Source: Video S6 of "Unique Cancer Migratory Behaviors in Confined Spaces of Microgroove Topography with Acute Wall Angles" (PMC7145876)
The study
The authors mould PDMS substrates with grooves 100 µm wide and 40 µm high, whose walls meet the floor at 60 to 120 degrees, coat them with fibronectin, and compare how normal breast epithelial cells (MCF10A), non-invasive breast cancer cells (MCF7) and invasive breast cancer cells (MDAMB231) move along the groove edges.

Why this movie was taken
It shows MDAMB231 cells, with no drug treatment mentioned, along an acute angle wall (below 90 degrees; the exact angle is not given). Companion movies show other wall angles and cell types. It is a single panel of transmitted light time-lapse, with no fluorescent marker, filmed at 10x from about 24 h after seeding. Images are 5 min apart; the printed clock runs from 0:00 to 4:05 (hours:minutes). Scale bar 100 µm. The long horizontal dark and bright lines belong to the groove structure, but no label says which line is which edge. The small round spots are not identified.

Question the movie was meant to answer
How does an invasive cancer cell move along an acute angle wall, in speed, direction and shape, over about 4 h?

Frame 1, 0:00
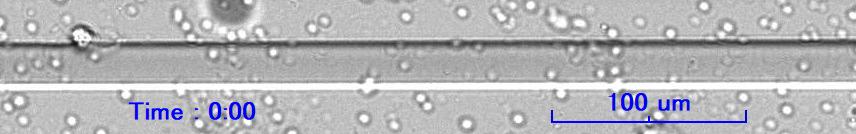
An MDAMB231 cell, from an invasive, mesenchymal-type breast cancer line, is crawling or about to crawl on fibronectin-coated PDMS along an edge of the groove wall. In such cells generally, integrins grip the fibronectin, actin polymerisation pushes the front outward, and actomyosin contraction pulls the body and rear after it. An edge offers adhesion on two planes, so it may align the protrusions and bias migration along it. In related groove experiments, cancer cells were less faithful to walls than normal epithelial cells, often detaching and even climbing 40 µm walls (PMC5484713).

The cell sits astride the dark groove line: a compact, refractile, granular body about 10 µm across, with a thin, faint outline reaching roughly 15–20 µm along the line on one side. The body is probably thick and rounded while a flat protrusion already probes the edge, suggesting early polarity, but one frame cannot show movement. The strip between the two lines is about 22 µm wide; a 40 µm wall leaning at about 60 degrees would project to that width, so it is probably the sloping wall. Nothing shows whether the dark line is the foot or the rim of that wall. The body lies mostly outside the strip, where an overhang would not squeeze it.

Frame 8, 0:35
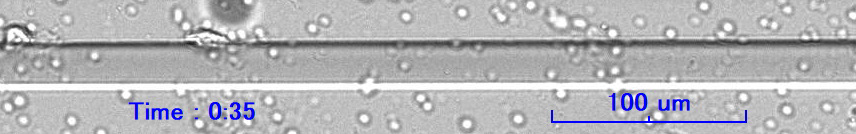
The first MDAMB231 cell has turned its early polarity into persistent, one-way migration along the edge, supporting the earlier guess that the faint process was its leading protrusion. For about 25 minutes the compact body follows that thin front at roughly 2.2 µm/min, covering about 55 µm without reversing or leaving the line. No long tail stays behind, so rear adhesions probably release promptly as actomyosin contraction draws the thick body forward; the edge probably keeps protrusion confined to one axis.

In the last 10 minutes the cell slows to about 1.2 µm/min. Its rear all but stops after 0:30 while its front goes on, so by 0:35 the body has flattened and stretched to about 20 µm along the edge. This may mean stronger adhesion and spreading while the rear lags; the nearby spots could also hinder it, but nothing shows that they do.

A second cell enters from behind, its thin front at about 0:20 and its body at 0:25, with the front also pointing along the edge. It travels the same way, roughly 100 µm behind, too far for visible contact to explain the slowing. A refractile object beyond the strip, probably another cell, shows only at the limit of view.

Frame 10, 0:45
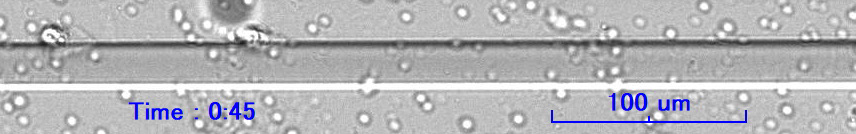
The leading MDAMB231 cell completes its stretch by releasing its rear and speeds up again. Between 0:35 and 0:40 its rear jumps forward by about 18 µm while the elongated body shortens into a compact, refractile mass. The body advances about 22 µm in 10 minutes, back to roughly 2 µm/min. This favours the lagging-rear explanation for the slowing: adhesions probably held until actomyosin tension detached them. The cell also moves on past the nearby spots, which makes lasting obstruction less likely.

The trailing cell stays rounded and moves about 18 µm the same way, keeping its distance of roughly 100 µm, so both cells maintain direction without visible contact. Its thin, tapering front reaches about 20 µm ahead, with faint outlines on both sides of the edge. The protrusion therefore probably grips the flat surface and the adjoining wall together while the thick body rides mostly on the flat side, a two-plane hold that could help steer it along the edge.

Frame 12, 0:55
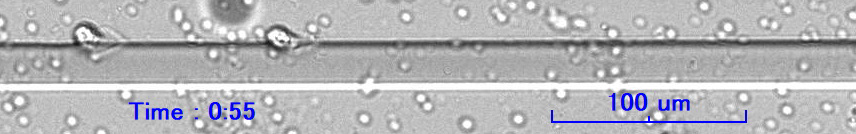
Both MDAMB231 cells settle into steady, one-way gliding along the edge, each with a thick compact body following a thin protrusion at an almost fixed distance. The leader advances about 15 µm in 10 minutes (1.5 µm/min), with no repeat of its earlier stall and stretch, and regains a rounded body behind a front reaching about 20 µm ahead. This suggests that front adhesion, contraction and rear release are now better matched.

The follower covers about 17 µm, roughly 10 µm in the first 5 minutes and 7 µm in the next, while its tip advances more evenly. Its front strengthens the two-plane idea: one margin runs over the flat surface and another over the adjoining strip, and both converge at the edge, where the tip leads. The corner may therefore focus protrusion along its line. The strip-side margin reaches past a fixed spot without visible deflection.

The gap stays near 100 µm, so the similar speeds need no contact between the cells.

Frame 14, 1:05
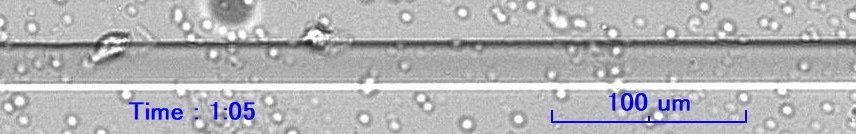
The follower has entered a stretched phase like the leader's at 0:35. In the first 5 minutes its rounded body moves about 11 µm. In the next 5 minutes its centre gains only about 3 µm as the body elongates to roughly 23 µm, while its thin front advances another 10 µm or so. Protrusion therefore continues while the rear lags, probably because adhesions there resist actomyosin pull.

The body now lies obliquely across the edge, rear on the strip and front toward the flat side, so the earlier idea that it rides mostly on the flat side does not always hold. The rear may be anchored on the adjoining wall, but the adhesions are not visible.

The leader glides on at an even 1.9 µm/min, remaining compact. Its flat-side margin reaches and overlaps a nearby spot, which is no longer distinct by 1:05, perhaps covered or displaced. The cell does not slow, further weakening the obstruction idea. The gap widens slightly, to about 105 µm, as the two cells fall out of step.

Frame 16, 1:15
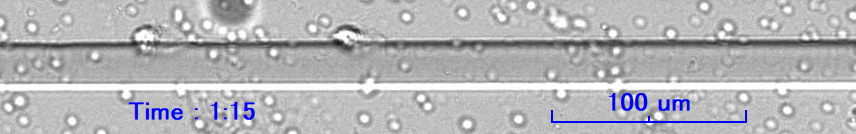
The follower MDAMB231 cell ends its stretched phase by releasing its rear, repeating what the leader did between 0:35 and 0:40. In the first 5 minutes its rear jumps forward about 15 µm and leaves the adjoining strip, while the body's front edge gains only about 7 µm, so the body rounds up to about 14 µm across the edge. It then advances another 8–9 µm, still compact. Two cells now show this stretch-and-release cycle, which suggests an intrinsic adhesion–contraction rhythm, probably actomyosin tension building until rear adhesions give way. The follower's thin front keeps its convergent margins, with the tip at the edge, so the oblique stretch did not cost it direction.

The leader stays compact at about 1.5 µm/min, and the gap returns to roughly 103 µm. Two spots now lie clear behind it, one newly visible again, so the missing spot was probably covered rather than displaced; the cell passed without visible deflection.

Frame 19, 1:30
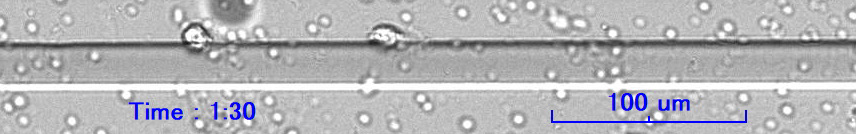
Both MDAMB231 cells keep migrating one way along the edge, but through short cycles of slowing and rear release. The leader repeats its stretch: between 1:20 and 1:25 its rear barely moves while the front advances, so the body flattens to about 19 µm and its centre gains only 4 µm. Its rear then jumps about 11 µm by 1:30. The better matching of adhesion and contraction suggested at 0:55 was therefore temporary.

The follower surges about 13 µm as a rounded body, then slows to about 4 µm as it becomes wedge-shaped, with a thin part lagging on the adjoining strip. By 1:30 that part is gone and the cell is round again, 8 µm further on. Probably the strip-side adhesions resisted actomyosin pull until they released.

The cells slow together this time, but remain about 100 µm apart without visible contact, so coincidence is plausible. The follower now overlaps a nearby spot, which could add drag, though the leader slows with no such cluster ahead. Average speeds are about 1.7 µm/min (follower) and 1.4 µm/min (leader).

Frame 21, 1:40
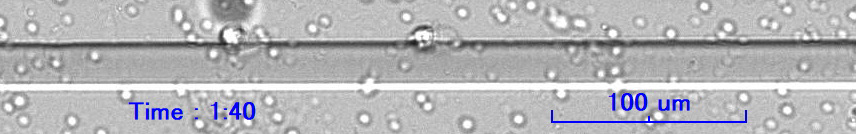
Both MDAMB231 cells are in a fast, well-coupled phase, with front advance and rear retraction now nearly keeping pace. Each covers about 8–10 µm in both 5-minute steps, so both move at about 1.8 µm/min, without pausing or reversing. The leader shortens from roughly 17–20 to 12 µm as its rear gains on its front, while a thin protrusion still spreads ahead. Actomyosin contraction is probably drawing the body up to front adhesions that hold.

The follower flattens at 1:35 and is compact again by 1:40, yet does not slow. A change in body shape therefore need not signal a stall; the rear must also hold on. It crosses the spots at steady speed, and those it had covered reappear behind it, weakening the drag idea from 1:30. Its front now shows an oblique margin on the adjoining strip converging on the edge, again consistent with two-plane guidance. The gap remains just under 100 µm.

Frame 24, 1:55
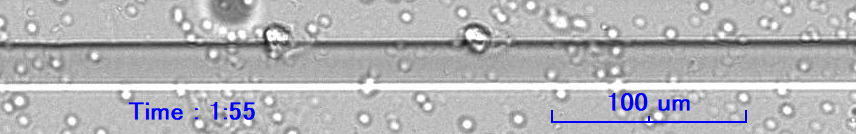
Both MDAMB231 cells keep gliding forward without a stall. The leader holds its pace and quickens a little, covering about 8, 9 and then 10 µm per 5 minutes (average 1.8 µm/min), while the follower drops to about 6 µm before recovering to 8–9 µm (1.5 µm/min). The leader's rear keeps pace with its front, so rear adhesions are probably releasing continuously rather than in jumps.

The leader also settles more squarely across the edge. Its thick body, mostly on the flat side at 1:40, bulges clearly onto the adjoining strip by 1:50 and straddles the edge at 1:55, while its thin front stays about 10–15 µm ahead. The follower's body stays mainly on the flat side as it passes a fixed spot on the strip, but its thin front lays an oblique margin over the strip. Body position across the edge therefore varies, yet direction does not, suggesting that the leading protrusion does the steering.

A spot at the edge disappears beneath the leader and re-emerges behind it in place, so the cell crosses it unhindered. The gap widens to about 103 µm.

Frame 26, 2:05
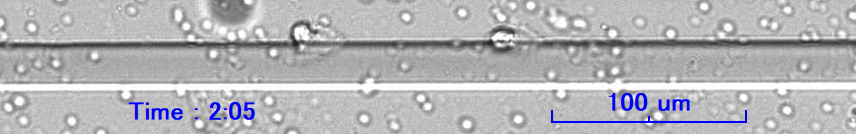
Both MDAMB231 cells keep migrating one way along the edge but ease off from the faster pace before 1:55. Each advances about 6–8 µm per 5 minutes, or roughly 1.4 µm/min. Their rears keep up with their bodies, so this slowing differs from the earlier stretch-and-release stalls; the whole cycle of protrusion, contraction and detachment may simply be running more slowly.

The fronts speed up late. By 2:05 the follower spreads a broad, thin fan with faint margins on the flat surface and adjoining strip, its tip about 10 µm further along in the last 5 minutes. Its compact body sits mainly on the flat side. The leader's front gains a similar distance as its body flattens slightly. Actin-driven protrusion is probably outpacing body traction, while the edge still orients the front.

A fixed spot emerges behind the follower undisturbed, and the gap stays near 103 µm.

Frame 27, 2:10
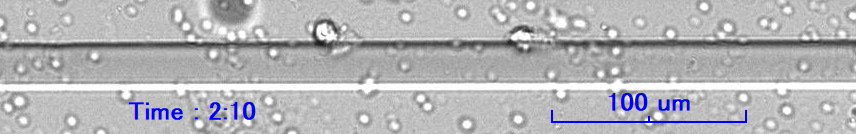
The follower MDAMB231 cell converts its newly spread front into traction. Its thick body surges about 12 µm in 5 minutes (2.4 µm/min, close to double its recent pace) and closes on a front that advances less, about 9 µm, so the exposed protrusion ahead shortens. This supports the 2:05 idea that protrusion had outpaced the body: the front adhesions probably held while actomyosin contraction pulled the cell mass forward. The rear moves about as far as the body, leaving no tail, and the body stays compact, so this is not a stretch-and-release jump. On the adjoining strip, the oblique margin persists and shifts forward, still converging on the edge while the body rides on the flat side.

The leader also speeds up, to about 10 µm, with its rear keeping pace. The gap narrows to roughly 101 µm, still without visible contact. A fixed spot in the follower's path is no longer distinct, probably because the body lies over it.

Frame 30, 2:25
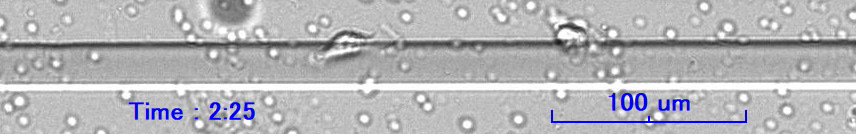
The follower MDAMB231 cell enters its strongest stretch so far, because its front keeps protruding while part of its rear stays on the adjoining strip. Its body centre gains about 7 µm, then 3 µm, then only 1–2 µm per 5 minutes, yet its thin front advances about 20 µm overall, its faint margins converging on the edge by 2:25. The rounded body slides into the corner and flattens obliquely to about 25 µm, or over 30 µm including the tail. Actomyosin is probably pulling against rear adhesions on the strip, as in its 1:05 stretch. Between 2:15 and 2:25 the tail tip even moves back about 6 µm, so this part may be spreading over the wall, or a thin process may only now be thick enough to see.

The leader briefly elongates at 2:15, rounds up and continues at 1.7 µm/min, its rear keeping pace. The gap widens to about 114 µm, the largest yet, so the cells' speeds are not locked together.

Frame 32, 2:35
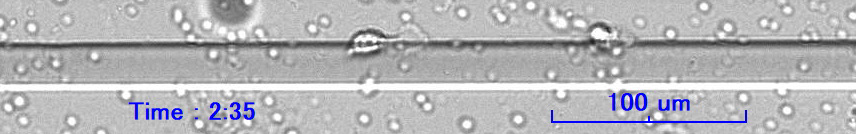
The follower MDAMB231 cell reaches the limit of its long stretch and breaks free. Up to 2:30 its body centre barely moves while it lengthens obliquely to over 30 µm, its tail tip edging another 3 µm or so back along the strip. Over the next 5 minutes the rear jumps about 20 µm forward, leaving no visible tail, and the body shortens as its centre gains 10–12 µm. Actomyosin tension probably overcame the strip-side adhesions.

The front never waits: it advances about 6 µm in each step and by 2:35 opens into a broad, thin fan, mostly on the flat surface. Protrusion is therefore fairly steady, while rear detachment sets the jerky body motion. The rear corner still touches the strip.

The leader glides on at about 1.6 µm/min, contracting and leaving previously covered spots behind. The gap peaks near 122 µm, then narrows to about 118 µm as the follower recoils forward. At 2:35 the tip of another thin process, probably from an unseen cell on the flat surface, appears at the limit of view ahead of the follower's fan and separate from it.

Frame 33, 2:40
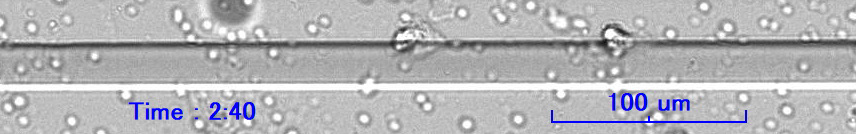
The follower MDAMB231 cell completes its recoil with its largest body step so far, now that its rear is free. Its centre gains about 18–20 µm in 5 minutes (nearly 4 µm/min), its rear leaves the strip-side anchorage and jumps slightly further, and the body shortens to roughly 13–14 µm. The thin front advances only about 9 µm, so the exposed fan shrinks. Actomyosin tension stored during the long stretch is probably being spent pulling the body onto front adhesions that hold, so the burst repays the stall rather than marking faster protrusion.

The body now rides mainly on the flat side, with its front still tapering to the edge. The process at the limit of view has meanwhile grown about 10 µm in from the border as a thin sheet with a blunt, U-shaped margin, like the lamellipodium of a neighbouring cell. It points toward the edge just ahead of the follower, and only a few micrometres separate it from the follower's fan, so the two cells may be about to meet.

The leader continues compactly by about 7 µm, and the gap closes to about 106 µm.

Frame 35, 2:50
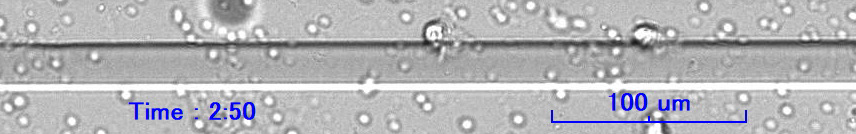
The follower MDAMB231 cell apparently meets a neighbour while dropping back from its recoil to steady gliding. At 2:45 the thin sheet from the flat side reaches down to the follower's fan, and their faint margins run together; by 2:50 the sheet has shrunk to a crumpled remnant that seems joined to the fan. These are probably two lamellipodia touching, after which the neighbour's withdraws or folds. Contact can redirect protrusion in many cell types (reviewed in PMC4761371), but here the follower does not yet turn. Its rounded body, about 11–13 µm, rides on the flat side and advances about 7 and then 8 µm per 5 minutes (1.5 µm/min), while its tip keeps pace along the edge. A short process also rests on the strip, so some contact there persists without enough grip to hold the cell back.

The leader holds about 1.5 µm/min, its rear following promptly, so the gap stays near 108 µm.

A very thin process begins to creep in from behind along the edge, and a refractile object, probably another cell, enters beyond the strip, too incomplete to judge its migration.

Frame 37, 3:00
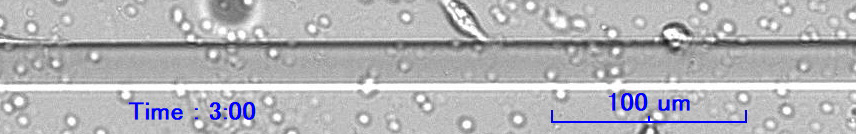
The follower MDAMB231 cell abruptly gives up its compact, edge-aligned gliding and stretches obliquely between the edge and the open flat surface, just after the neighbour's thin sheet reached its front. By 2:55 its round body has become a spindle about 25 µm long; by 3:00 it exceeds 30 µm and runs out of view. One end still tapers to the edge and advances about 7–8 µm in each step, while the other extends backward and away from the wall, close to where the neighbour's process had been. The process on the strip is gone by 2:55 and the front fan by 3:00, so grip at the edge has probably weakened. The outer end may be a competing protrusion, perhaps prompted or pulled by the contact, or an anchored rear; the timing suggests a link but cannot prove one. A stretch toward the flat side is new, unlike the earlier strip-side ones.

The leader, which met no neighbour, stays compact, moving about 9 then 6–7 µm. The thin process behind has lengthened to about 35 µm along the edge, probably another cell's front. The probable cell beyond the strip mostly leaves view.

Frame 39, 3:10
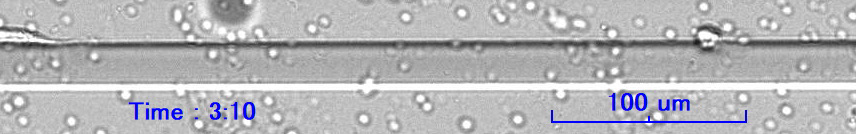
The follower MDAMB231 cell abandons the edge. Within 5 minutes its tapered edge-side end withdraws by roughly 20 µm onto the flat surface and merges into a compact, refractile body at the limit of view; by 3:10 it has gone. This favours the 3:00 reading that the outer end was a competing protrusion: its adhesions probably held while actomyosin contraction pulled in the former front, reversing polarity. The cell leaves toward the side from which the neighbour's process came, so simple repulsion by that contact fits poorly. A general contraction remains possible because the outer end was hidden. The edge therefore guides these cells without trapping them.

The leader remains compact and straddles the edge, advancing about 8 µm per 5 minutes (1.7 µm/min) with its rear keeping pace, so its guidance persists independently of the follower.

Behind them, the thin process proves to belong to an elongated cell. Its tip keeps advancing along the edge, about 7 and then 8–10 µm, while its thick, refractile part enters and fills the process by about 9–12 µm between 3:05 and 3:10. Protrusion and body traction are therefore running together, with the front aligned to the edge.

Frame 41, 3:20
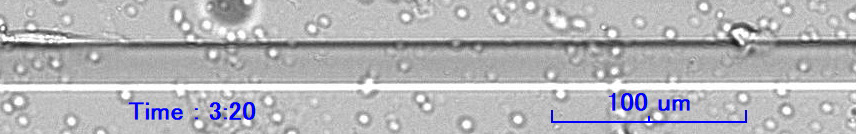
The leader MDAMB231 cell stays guided by the edge although its body again changes posture across it. It advances about 11 and then 7 µm (1.8 µm/min), and its rear keeps pace, so detachment is probably continuous. At 3:15 it spreads a thin, ruffled front onto both the flat surface and the strip, lengthening to about 20 µm. By 3:20 the body is compact again and mainly on the flat side, with an oblique ridge reaching the edge and only a small bump on the strip ahead. Contraction has probably drawn the body into this new front.

The elongated cell behind continues to protrude and fill: its tapered front extends about 14 µm along the edge while its thick part gains a similar distance and swings from a slant to nearly parallel with the edge. Edge-aligned adhesions may be orienting its body, giving a longer, thinner shape than the leader's at similar speed.

Near where the follower left, a thin, blunt-fronted sheet extends again from out of view toward the edge, reaching about 9 µm by 3:20. It may belong to the departed follower or to its neighbour.

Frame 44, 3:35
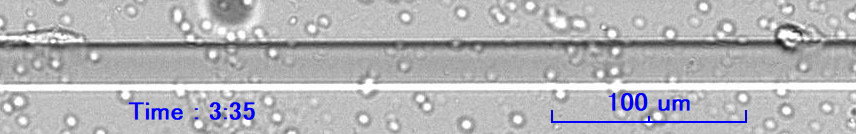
The elongated MDAMB231 cell behind suddenly gives up its edge-aligned front. Its tapered tip advances about 7 µm by 3:25 and then stops, while the body gathers into a bulge away from the wall by 3:30. By 3:35 the visible tip has withdrawn by roughly 25–30 µm, leaving a blunt end. The front adhesions probably failed while actomyosin tension was high and rear adhesions still held, so alignment with the edge does not guarantee lasting grip. This resembles the follower's withdrawal at 3:10, but no neighbour is seen touching this front, the rear is out of view and the body stays at the edge, so reversal is unproven; the cell may simply protrude again.

The leader passes through a mild stretch-and-release cycle. Its rear gains only 2–3 µm by 3:25 as the body lengthens and spreads over both sides of the edge. The rear then jumps about 11 µm, and the compact body continues at 2 µm/min behind a thin front that tapers to the edge. Its rear detachment is therefore still intermittent, not always continuous as suggested at 3:20.

The sheet on the flat surface spreads to about 12 µm from the border at 3:25 and is gone by 3:35 without reaching the edge.

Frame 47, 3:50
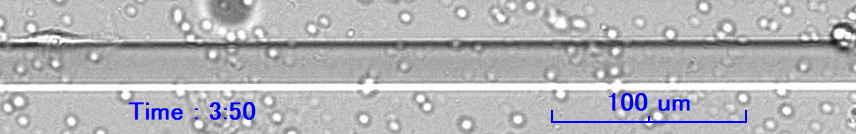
The elongated MDAMB231 cell behind rebuilds its front in the original direction, so the withdrawal at 3:35 was a failed grip rather than a reversal. Its blunt end draws back another 6 µm or so and the body bulges by 3:40, then a thin protrusion shoots roughly 16 µm along the edge by 3:45 and a little further by 3:50. Actin-driven protrusion is probably resuming once contraction eases, with the corner again orienting it. The body barely gains ground and lies as a low spindle, so the new front is not yet delivering much traction.

The leader keeps migrating along the edge and accelerates, its compact body gaining about 6, 8 and then 12 µm per 5 minutes (1.8 µm/min on average). Its rear moves up promptly each time, so detachment is not limiting now. At 3:45 its thin front spreads on both sides of the corner; the late surge is probably contraction onto those adhesions, but by 3:50 the front is out of view. Two spots lie clear behind it.

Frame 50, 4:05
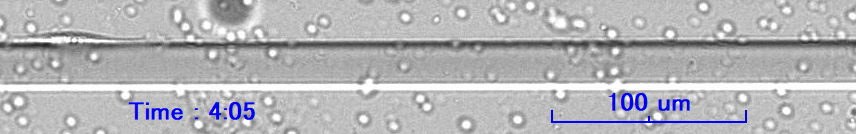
The elongated MDAMB231 cell turns its rebuilt front into slow forward movement. Its tapered tip extends roughly 20–25 µm along the edge in 15 minutes, while the thickest part of the body gains about 3–4 µm per 5 minutes (0.7 µm/min), a modest recovery from the near standstill at 3:50. The front therefore holds this time and probably delivers some traction, but protrusion still outruns the body. The cell thins into a spindle with a visible length of about 75 µm, its rear still stretched along the edge, so rear adhesions probably limit its speed. No rear release is seen.

The leader keeps migrating along the edge until it leaves view. Its rear moves about 10 µm by 3:55, uncovering spots, and the cell is gone by 4:00. It has followed the wall for roughly 400 µm without reversing, at about 1.7 µm/min. Together with the follower's departure, this suggests that the edge orients migration strongly but not obligatorily, while shape and speed vary between cells, probably with their adhesion and contraction. How much of this is owed to the acute angle itself cannot be told from these cells alone.

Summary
MDAMB231 cells crawl along the groove edge by protruding a thin front, gripping the fibronectin and pulling the thick body forward, probably by actomyosin contraction. The edge seems to orient the front, whose margins often spread on both sides and converge on it. The leader kept one direction from 0:00 until it left view by 4:00, mostly compact, with brief stretches (0:35, 1:25, 3:25) ended by rear release. A follower entered at about 0:20–0:25 and moved similarly, roughly 100 µm behind. It stretched at 1:05 and most strongly from 2:15 to 2:30, when its front advanced while its rear lagged on the adjoining strip; release then moved the body about 30 µm between 2:30 and 2:40. From 2:35 a thin sheet, probably a neighbour's lamellipodium, approached over the flat surface and apparently touched the follower's front at 2:45. At 2:55–3:10 the follower stretched toward that side, withdrew its edge-side end and left the edge. A further, elongated cell lost its front at 3:35, rebuilt it by 3:45 and advanced slowly through 4:05.

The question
This movie answers the question partly. The leader travelled about 400 µm in one direction at 1.7 µm/min (0:00, 1:15, 2:10, 3:00), and the follower averaged about 1.6 µm/min until 2:50, with body steps from near zero to 4 µm/min. Both were mostly compact (10–15 µm), stretching to 20–35 µm during stalls. The follower's departure (3:00–3:10) shows that guidance is not obligatory, and the elongated cell (about 75 µm visible, 0.7 µm/min late, 4:05) shows that neither shape nor speed is uniform. In the companion vertical-wall movie, two MDAMB231 cells also ran one way for hundreds of micrometres, at about 1 µm/min, so persistence is not special to the acute wall and the speed difference rests on a few cells. Which edge is followed is also uncertain: in three companion acute-wall movies (MCF10A, and MDAMB231 with blebbistatin or calyculin A) cells lie within the strip, whereas here the bodies lie mostly outside it, so these cells may not be tucked into the acute corner. Cancer cells are known to climb such walls (PMC5484713).

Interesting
1. The front advances while the body stalls, then the rear jumps (follower, 2:15–2:40). Rear detachment, sometimes on the strip, may set the speed. I am confident of the pattern but less of the cause: in the companion blebbistatin movie a cell still moves at about 1.3 µm/min, its compact body behind a thin front of about 40 µm, so full contractility is not essential for travel. Test: image paxillin and myosin light chain, with graded ROCK or myosin inhibition.

2. The follower leaves the edge just after apparent contact with a neighbour's thin sheet (2:45–3:10), whereas the elongated cell loses its front without visible contact and stays (3:35–3:45). Contact may trigger or tug out a competing protrusion; leaving toward the neighbour argues against simple repulsion. Confidence is low, because this is one event and the outer end was out of view. Test: in a wider field, compare departures with and without contact while tracking Rac activity.

3. Compact and spindle-shaped cells use the same edge, and the spindle is slower late on. This could reflect different adhesion or contractility states, or cell-cycle stage. The shape difference is clear; its link to speed is weak, from one spindle-shaped cell. Test: correlate shape and speed in many cells carrying adhesion and cell-cycle reporters.

